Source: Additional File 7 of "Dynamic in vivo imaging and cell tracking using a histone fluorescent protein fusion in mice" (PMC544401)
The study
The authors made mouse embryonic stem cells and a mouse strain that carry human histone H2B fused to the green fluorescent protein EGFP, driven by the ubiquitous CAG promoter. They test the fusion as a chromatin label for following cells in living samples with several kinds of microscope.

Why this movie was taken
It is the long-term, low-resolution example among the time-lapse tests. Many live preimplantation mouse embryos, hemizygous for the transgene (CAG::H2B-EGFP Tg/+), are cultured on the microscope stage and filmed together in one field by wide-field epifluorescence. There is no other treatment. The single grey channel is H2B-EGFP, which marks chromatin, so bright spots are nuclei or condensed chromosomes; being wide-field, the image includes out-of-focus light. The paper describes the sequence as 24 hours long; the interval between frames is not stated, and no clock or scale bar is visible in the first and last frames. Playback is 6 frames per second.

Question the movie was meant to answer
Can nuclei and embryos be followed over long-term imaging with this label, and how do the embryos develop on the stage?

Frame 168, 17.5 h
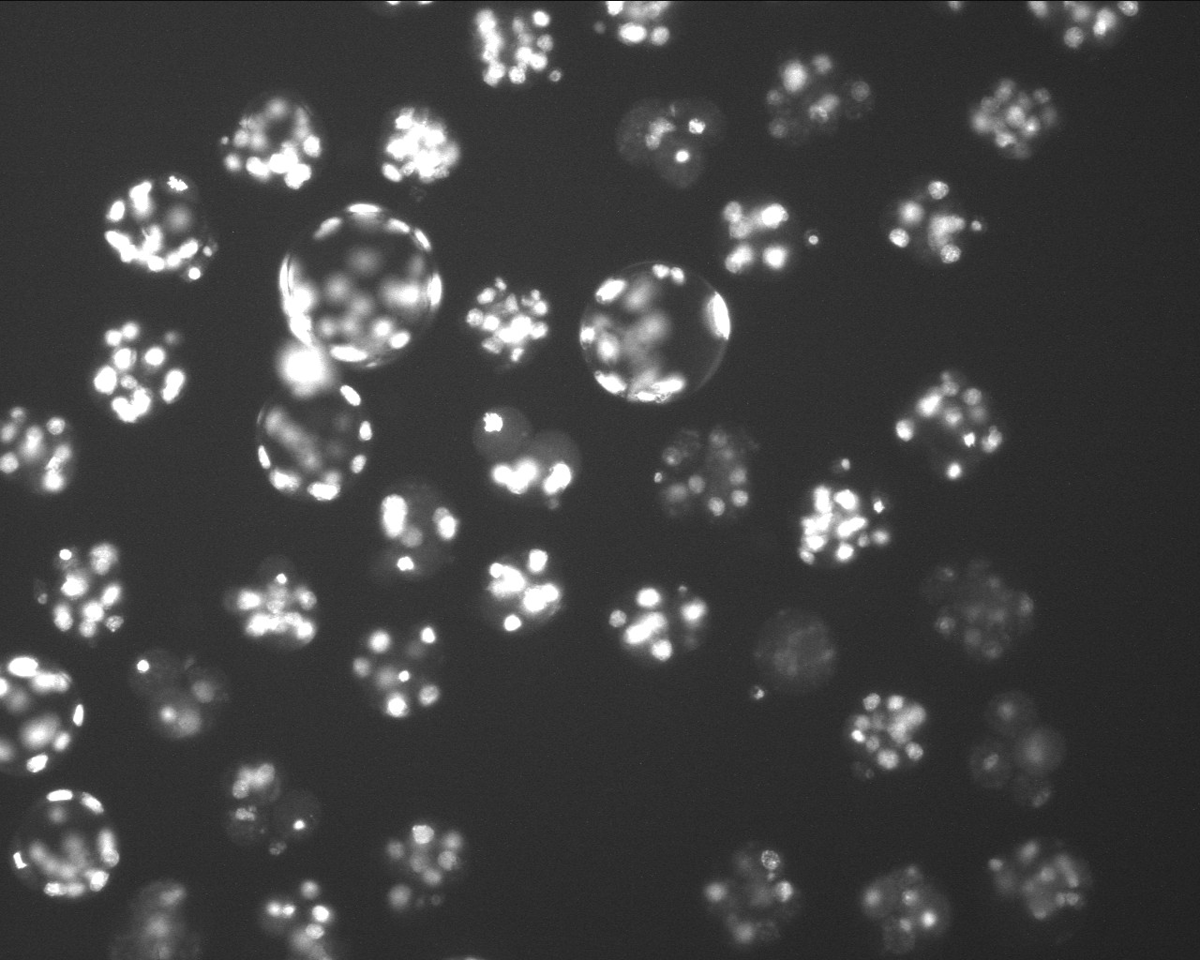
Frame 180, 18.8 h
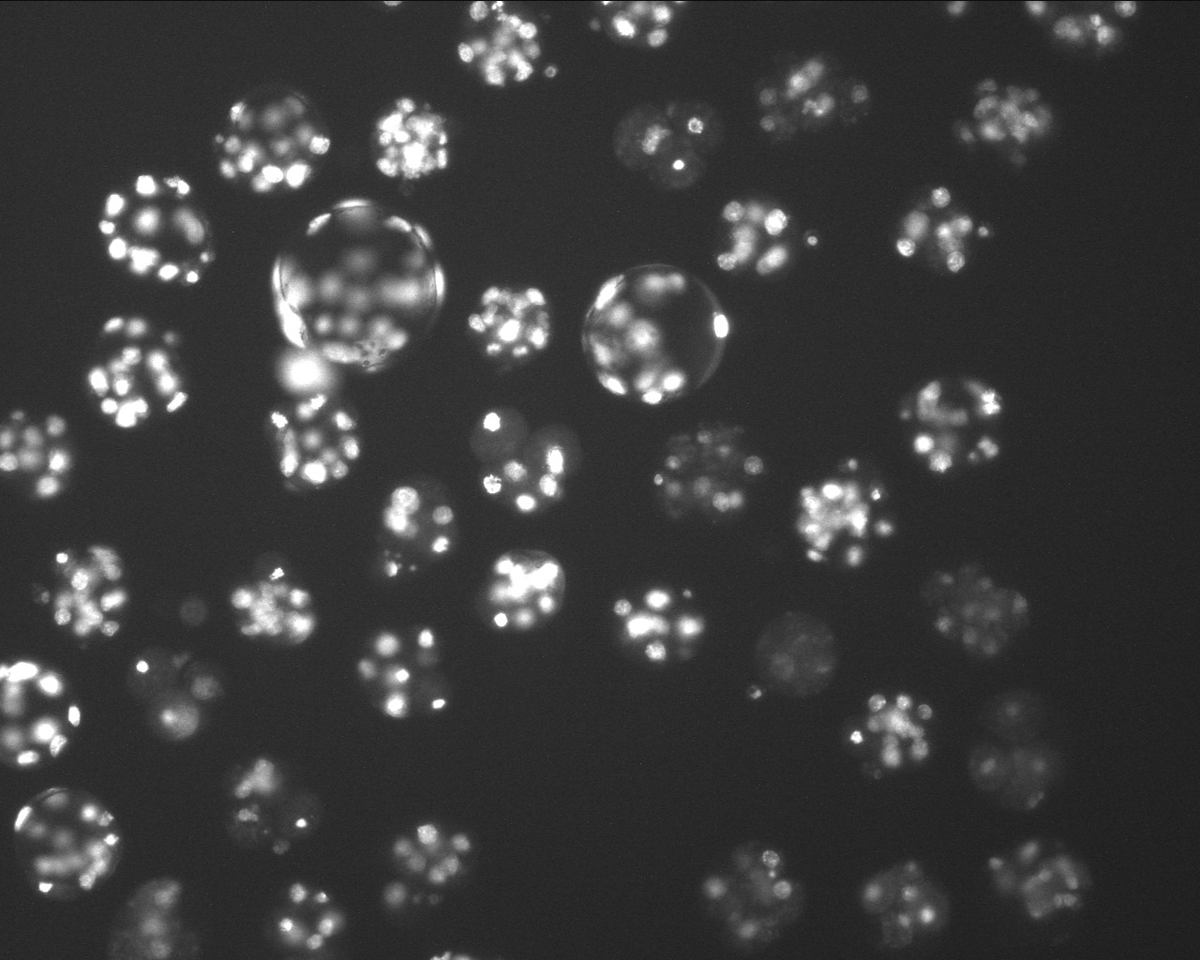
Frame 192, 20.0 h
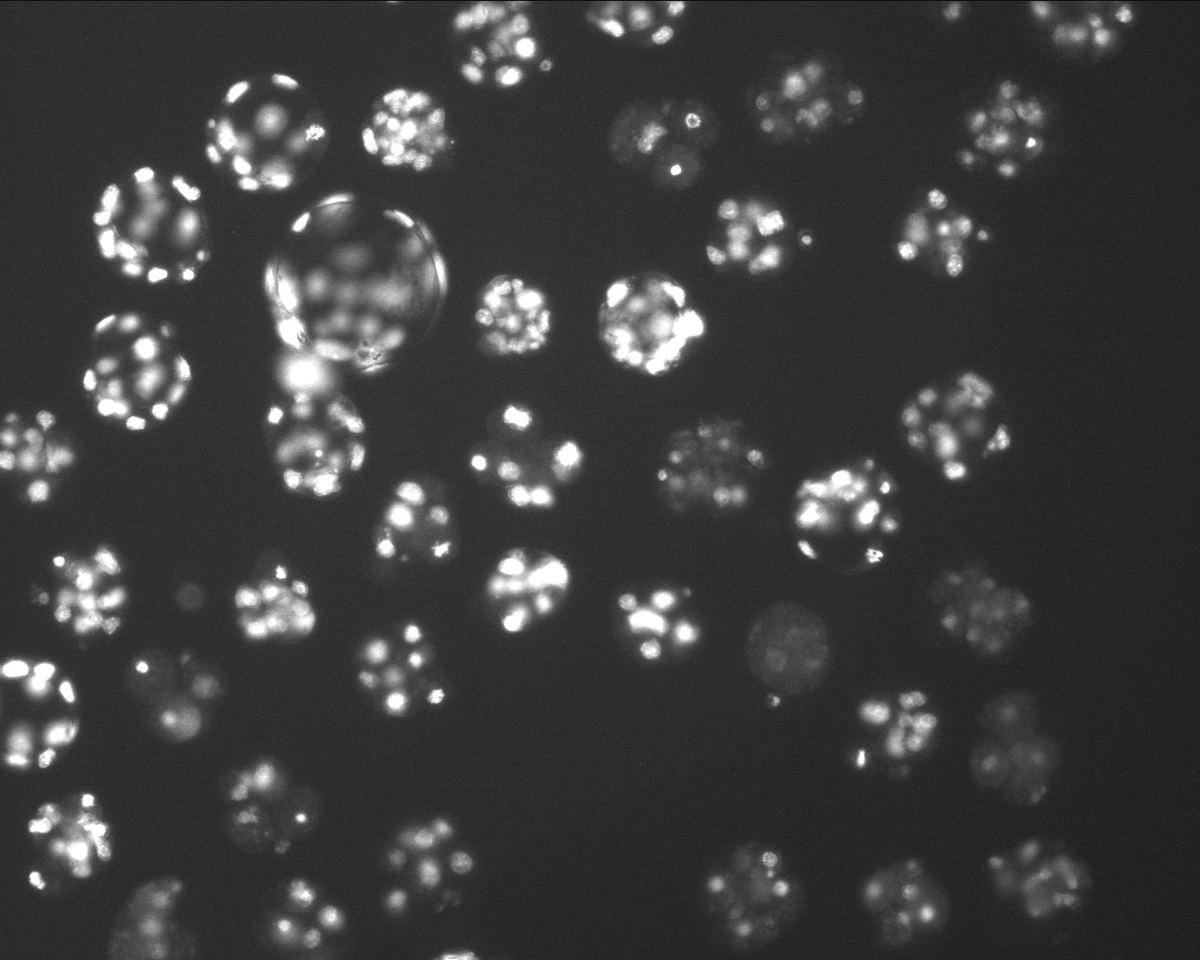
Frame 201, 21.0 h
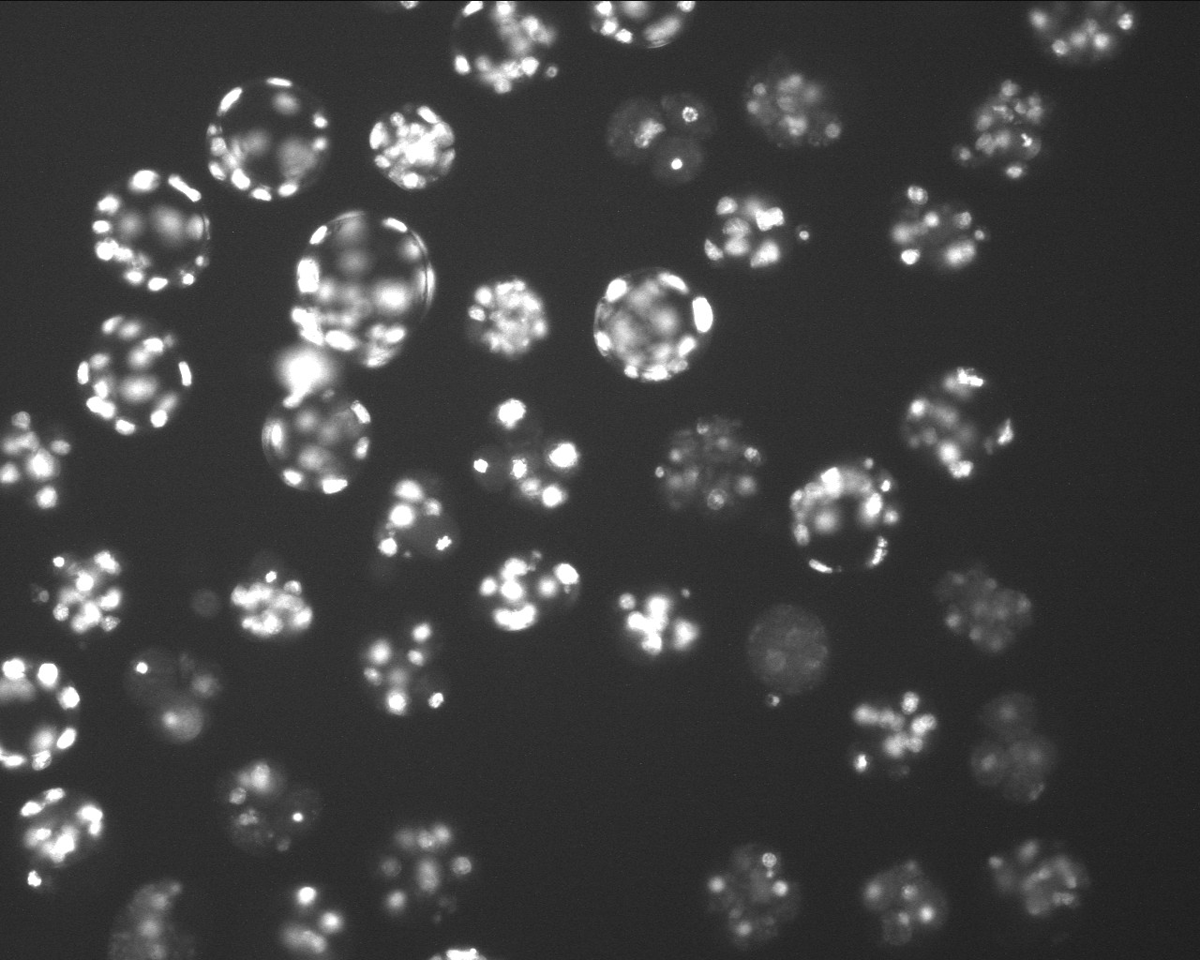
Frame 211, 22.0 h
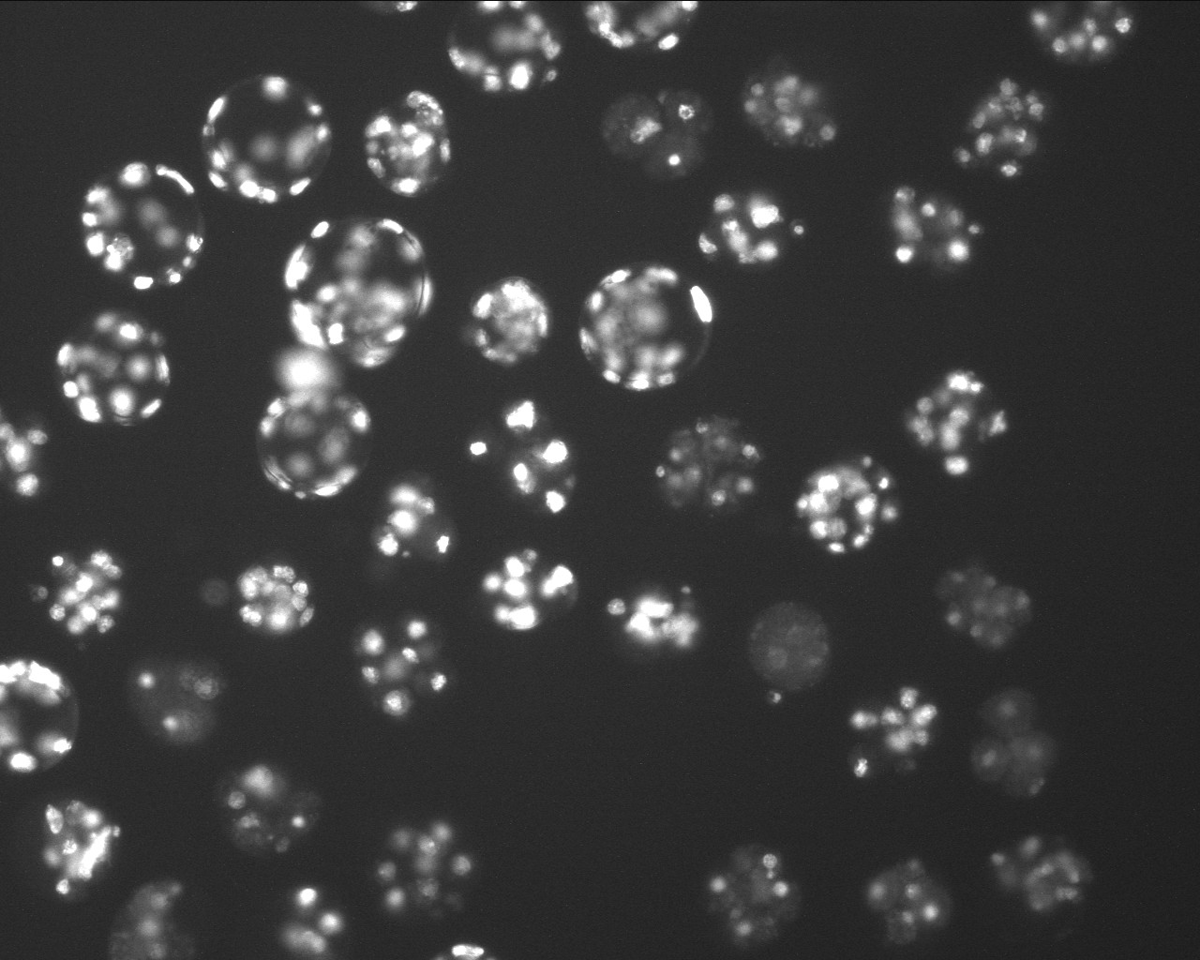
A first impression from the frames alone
The blastocoel seems to reopen on the same side after a collapse. Seen: at about 17.5-18.8 h the dark cavity is eccentric. One side has a sparse wall with an isolated bright, elongated nucleus, and most nuclei crowd the opposite side. The embryo collapses at 19.5-19.6 h and its nuclei pack together. By 22-24 h the dark space is again on the same side, again bordered by one conspicuous elongated wall nucleus. Inference: the embryo may keep its axis through near-total loss of cavity, because adhesion within a hidden inner cell mass, local junction properties or pumping in that wall sector makes it the easiest place to reopen. The notes treat refilling only as a change of width. The crowded side is also a candidate embryonic pole, although inner cell mass was never identified. Rotation or a coincidental view remains possible.

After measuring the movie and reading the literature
A collapsed mouse blastocyst reinflates facing its old side
One mouse embryo suddenly lost about half its volume and refilled over four hours with its fluid cavity on roughly the same side, most simply because its cells kept their places and some cavity probably remained; the only other embryo in the film that clearly collapsed and refilled did not visibly keep its side.

Two tests needed for the strong claim are missing or adverse. Complete closure of the cavity cannot be tested in one wide-field chromatin channel, and the only replicate does not support a general rule: the side is kept in 1 of 2 embryos seen to collapse sharply and refill. The count rests on viewing, because an automatic search gave no output.

A mouse blastocyst is a fluid-filled ball with a cell cluster at one pole, and in culture it often collapses and refills. In embryo B the observation holds. At about 19.5 h it shrinks within one frame interval from 139 to 110 px across and refills to about 150 px over four hours. The dark side points right before collapse, 11 to 27 degrees above horizontal, and right again afterwards, 1 to 10 degrees. While the embryo is packed, its polarity is near zero and its direction means nothing. A wall nucleus can be followed through, from -3 to +20 degrees, though it is saturated and fused with a neighbour for ten frames. No stage jump explains the collapse.

Several measurements weaken the idea of a preserved axis. The nucleus and the cavity turn in opposite senses, so relative to that nucleus the cavity shifts by about 45 degrees. The broad side is kept, not a fixed angle. The wall pattern gives a shift of only 6 degrees, but the full ring gives an ambiguous 60 to 68 degrees. The collapsed embryo was 109 px wide, against about 96 px before it had a cavity, so about a fifth of the cavity probably remained, although none is resolved. Projected direction also drifts by tens of degrees without any collapse. Embryo C changed direction by about 130 degrees across collapse and refilling; it may have rolled, and a bright neighbour spoils the measure.

The best explanation for B is passive: cells largely keep their neighbours and the same space refills. Its empty side already faced right when the cavity first formed. This is inferred. Inner cell mass, adhesion and pumping are all untested, and coincidence remains possible.

The source paper mentions cavitation but not collapse in the passages read; Fig. 6b shows stills six hours apart. The nearest opened paper follows collapse and re-expansion in hatching mouse blastocysts and the resulting position of inner cells. What is left as new is one angle in one embryo: an ordinary outcome, of modest interest.

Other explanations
(a) Active memory: a wall sector with weak adhesion or strong pumping chooses the site again after full closure. About 4%. For: same broad side. Against: full closure not shown; no readout; the cavity moved about 45 deg relative to the landmark nucleus; C did not keep its side.
(b) Coincidence or favourable view. About 18%. For: one event, chance 11-25%; projected direction drifts without collapse (B from about -7 to -76 deg and back over frames 140-165; G 66 to 126 deg over 186-226). Against: continuity of nuclei through the event.
(c) The bright nucleus after refilling is another cell: about 10% for that sub-claim; it fuses with a neighbour in 190-199, but the cavity side does not depend on it.
(d) Splice, drift or focus jump: under 2%; neighbours unchanged across 187-188 and whole-field shift about 0.
Counter-case C (x 316, y 440): radius 62.5 to 53 px at frames 177-179, about 64 px by 217; polarity 104-118 deg before, about -119 deg after, a change of about 125-135 deg. Its left wall nuclei move downward during refilling, suggesting roll or cell movement, and the bright blob above contaminates the measure, so C is ambiguous, not a clean refutation.

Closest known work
Nearest opened: PMC5383253 (passages read), mouse time-lapse of 8-shaped hatching. Same: collapse and re-expansion (about 25 min) and the fate of ICM position; Oct3/4-positive cells are afterwards attached opposite the hatching site. Differs: collapse outside the zona; cavity angle in ordinary collapse not tracked in the passages seen. It cites Niimura 2003 on mouse blastocyst contractions (not opened). Left as new: only the angle before and after in one embryo.
PMC6334947 (passages read): human contraction and re-expansion; cites Niimura on contractions above and below 20% volume; no cavity direction in the passages seen.
PMC11532623 (passages read): review; collapse and re-expansion can separate the ICM in human embryos, so retention looks like the ordinary outcome (inference).
PMC12043133 (passages read): mouse blastocyst area and trophectoderm sodium, with collapse; no direction in the passages seen.
PMC6912163 (passages read): serial needle deflation of mouse lumina; lineage outcome, no re-opening angle in the passages seen.
PMC10546075, PMC6993169 (not opened; abstract openings): clinical blastocyst collapse. Nine title-and-abstract searches found no paper measuring the re-opening angle; Niimura 2003 and closed papers were not examined.

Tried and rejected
Simple threshold tracking of the wall nucleus jumped to fused blobs at frame 189; replaced by watershed tracking. Polarity in the packed frames rejected, magnitude near zero. Full-ring correlation gave -68 and -60 deg shifts with weak peaks; the wall-only version is preferred because the dark sector dominates the ring, but the disagreement is reported. An automatic search of all embryos for collapse and refill events returned no output and was not rerun, so the count of 2 rests on viewing and may miss events. A: polarity about 91 deg at 184, 56 at 196, 67 at 226, partial contraction beside a bright blob. E: cavity faces down (-60 to -85 deg), collapses between 204 and 208, no clear refilling. D: collapses between 188 and 191, no clear refilling.

